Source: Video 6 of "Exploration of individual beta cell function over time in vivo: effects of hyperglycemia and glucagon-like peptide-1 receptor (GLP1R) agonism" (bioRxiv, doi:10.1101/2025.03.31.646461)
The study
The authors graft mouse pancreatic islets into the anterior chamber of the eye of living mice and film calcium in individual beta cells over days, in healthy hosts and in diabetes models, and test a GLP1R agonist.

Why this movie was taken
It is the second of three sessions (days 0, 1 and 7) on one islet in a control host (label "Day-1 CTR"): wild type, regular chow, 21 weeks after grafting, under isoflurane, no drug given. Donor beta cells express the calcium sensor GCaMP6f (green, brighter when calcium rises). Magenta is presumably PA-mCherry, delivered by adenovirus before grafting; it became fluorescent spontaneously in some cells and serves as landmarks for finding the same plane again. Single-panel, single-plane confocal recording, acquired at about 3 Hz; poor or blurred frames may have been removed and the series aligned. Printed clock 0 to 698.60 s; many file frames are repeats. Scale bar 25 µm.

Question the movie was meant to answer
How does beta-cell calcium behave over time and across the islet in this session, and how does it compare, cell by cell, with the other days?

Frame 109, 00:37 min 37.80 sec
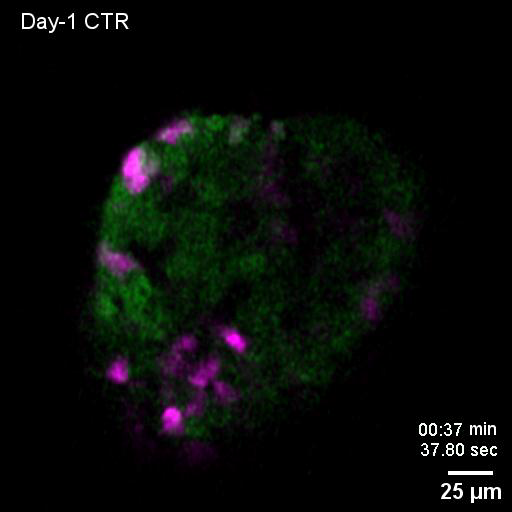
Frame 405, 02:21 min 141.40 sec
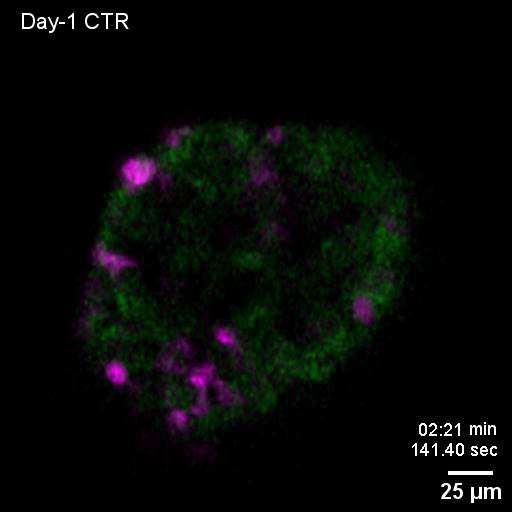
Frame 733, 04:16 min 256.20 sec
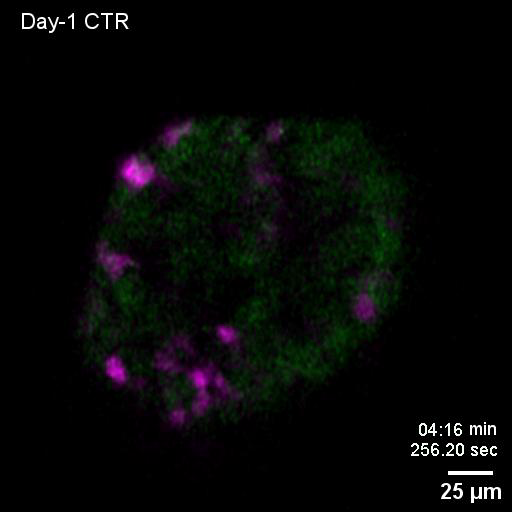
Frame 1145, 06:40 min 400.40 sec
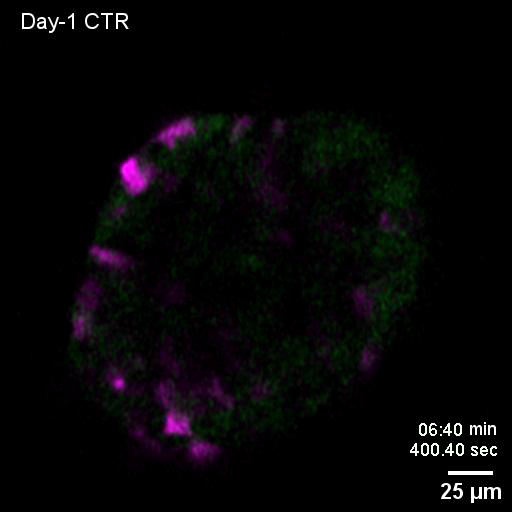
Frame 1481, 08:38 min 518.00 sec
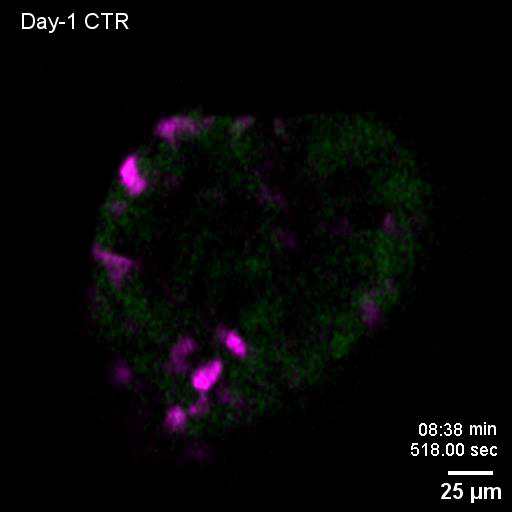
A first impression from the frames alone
Active and silent territories seem to meet along a notch-to-core seam, as if the islet had two coupled lobes. Seen: in the left-sided starts at 37.8 s (frame 109) and 239.4 s (frame 685), GCaMP6f is raised left of the seam, including the core there, and drops near it. In the right-sided start at 159.6 s (frame 457) the raised territory lies right of the notch and the left stays dim. At 338.8 s (frame 970), while the pulse ends, the left half and core spot are still up and the adjoining right core is dim, again with an edge near the dark column. At full peaks (418.6, 459.2, 498.4 s) the column stays dark, so it is poor in active sensor cells. Inference: a vessel, a strip of non-beta cells, or the junction of two fused islets may lower coupling there, leaving two groups that can each start a pulse and recruit the other 1-3 s later. That would explain both the changing start side and the left-right lag. The earlier notes treated the lag as uniform conduction across the islet. It is a guess from few mid-recruitment views.

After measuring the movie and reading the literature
Calcium wave fronts often pause at a dark column
In one grafted mouse islet, the rising edge of calcium waves lay at the same dark internal column in 8 of 14 usable pulses on day 1 and 13 of 13 on day 7, but in only 2 of 6 on day 0, suggesting a leaky delay line whose cause is untested.

The first reader proposed that this islet behaves as two lobes meeting along a dark column from the notch to the core. The claim needs four tests: fronts gathering at the column more than a smooth wave would give, the same from both directions, repetition in other sessions, and absence in another islet. The last was not run. The others gave a mixed answer.

What speaks against it comes first. On day 0 only 2 of 6 usable rising fronts and none of 8 falling ones lie at the column. On day 1, falling edges lie there in only 4 of 15, and left-started rises in 2 of 4. A two-dimensional comparison with simulated smooth waves was not significant on days 0 or 1, and mean onset times on day 1 show no abrupt jump.

What speaks for it concerns rising fronts. After correction for the rocking focal plane, 6 of 10 right-started pulses on day 1 have their steepest step at the column, against 28% expected (p=0.032). Leaving the dim pixels out keeps the step, and plateau frames lack it. Examples are 84.0, 204.4, 275.8 and 369.6 s; the reader's own frames are weaker, because at 37.8 and 239.4 s activity has partly crossed and at 159.6 s the front has not arrived. On day 7 the count is 9 of 9 from the right and 4 of 4 from the left, visible in raw frames. On day 8 right starts step at that session's dim column on average, a match read after the fact.

So a preferred but leaky delay at this column is probable in this islet (about 0.7). On day 1 all 17 pulses reach both sides, so it does not block. A lower-left territory has its own edge, which makes 'two lobes' too simple.

The cause is untested. The authors state that dark areas in their movies are vessels, so a vessel interrupting beta-cell contacts is a fair guess, but reduced coupling, intrinsic differences and recruitment through other depths remain open.

The full text and Figs 1-4, with SFigs 2-3, report no seam or delay. Spatial modules and non-beta bottlenecks are already in print, and so are changing wave axes. What remains new is modest: one islet in which rising fronts return to one visible structure across days. The original 3 Hz data with a vessel label would settle it.

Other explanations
1. Smooth wave caught mid-islet by chance at 1.4 s sampling, about 0.2. For: day 1 only p=0.032 in 1D and not significant in 2D; day 0 negative. Against: 13 of 13 on day 7 (28-31% expected for right starts on days 1 and 7).
2. Normalisation or focus artefact, about 0.1. For: plateau gain at this line. Against: gap-skipping step, flat plateau control, raw frames.
3. A real step caused by lobes of different excitability with normal coupling, about 0.25 of real-step cases. For: right usually starts on day 1. Against: left starts also step on day 7. Not excluded.
4. A real step caused by each side being recruited from another depth, about 0.2 of real-step cases. Single plane; not excluded.
Vessel, non-beta strip and fused islets cannot be separated.

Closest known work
Nearest: PMC12709238 (passages read). Beta-cell networks are spatially modular, aligned with simultaneous activation; non-beta 'bottlenecks' and 'islets within islets' are discussed for human islets; mouse activity is said often to cross module borders. Same: leaky spatial modules. Left as new: fronts tied to one visible dark column in vivo and seen again days later, in one islet. PMC11820133 (passages read): wave axis changes between oscillations in 57% of 25 islets; same changing start side, no fixed boundary in the passages read. PMC5743929 (passages read): heterogeneous coupling and sub-regional origins, no located structure. PMC11996457 is the source preprint.

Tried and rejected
Local squared-difference boundary map: dominated by plateau and focus noise. Matched-displacement correlation scan: line best on days 0 and 7, top 25% on day 1, open to low signal near the column. Cubic-surface-plus-step scan: top 0.4% of lines on day 1, but smooth simulations and plateau frames ranked similarly; beat the null only on day 7 (contrast p=0.003 onset, below 1/300 offset; residual fraction p=0.36 onset, 0.047 offset; rank p=0.30 for both). Not run: different-islet control, per-cell onsets at 3 Hz (not in the file), vessel or connexin labelling (not available).

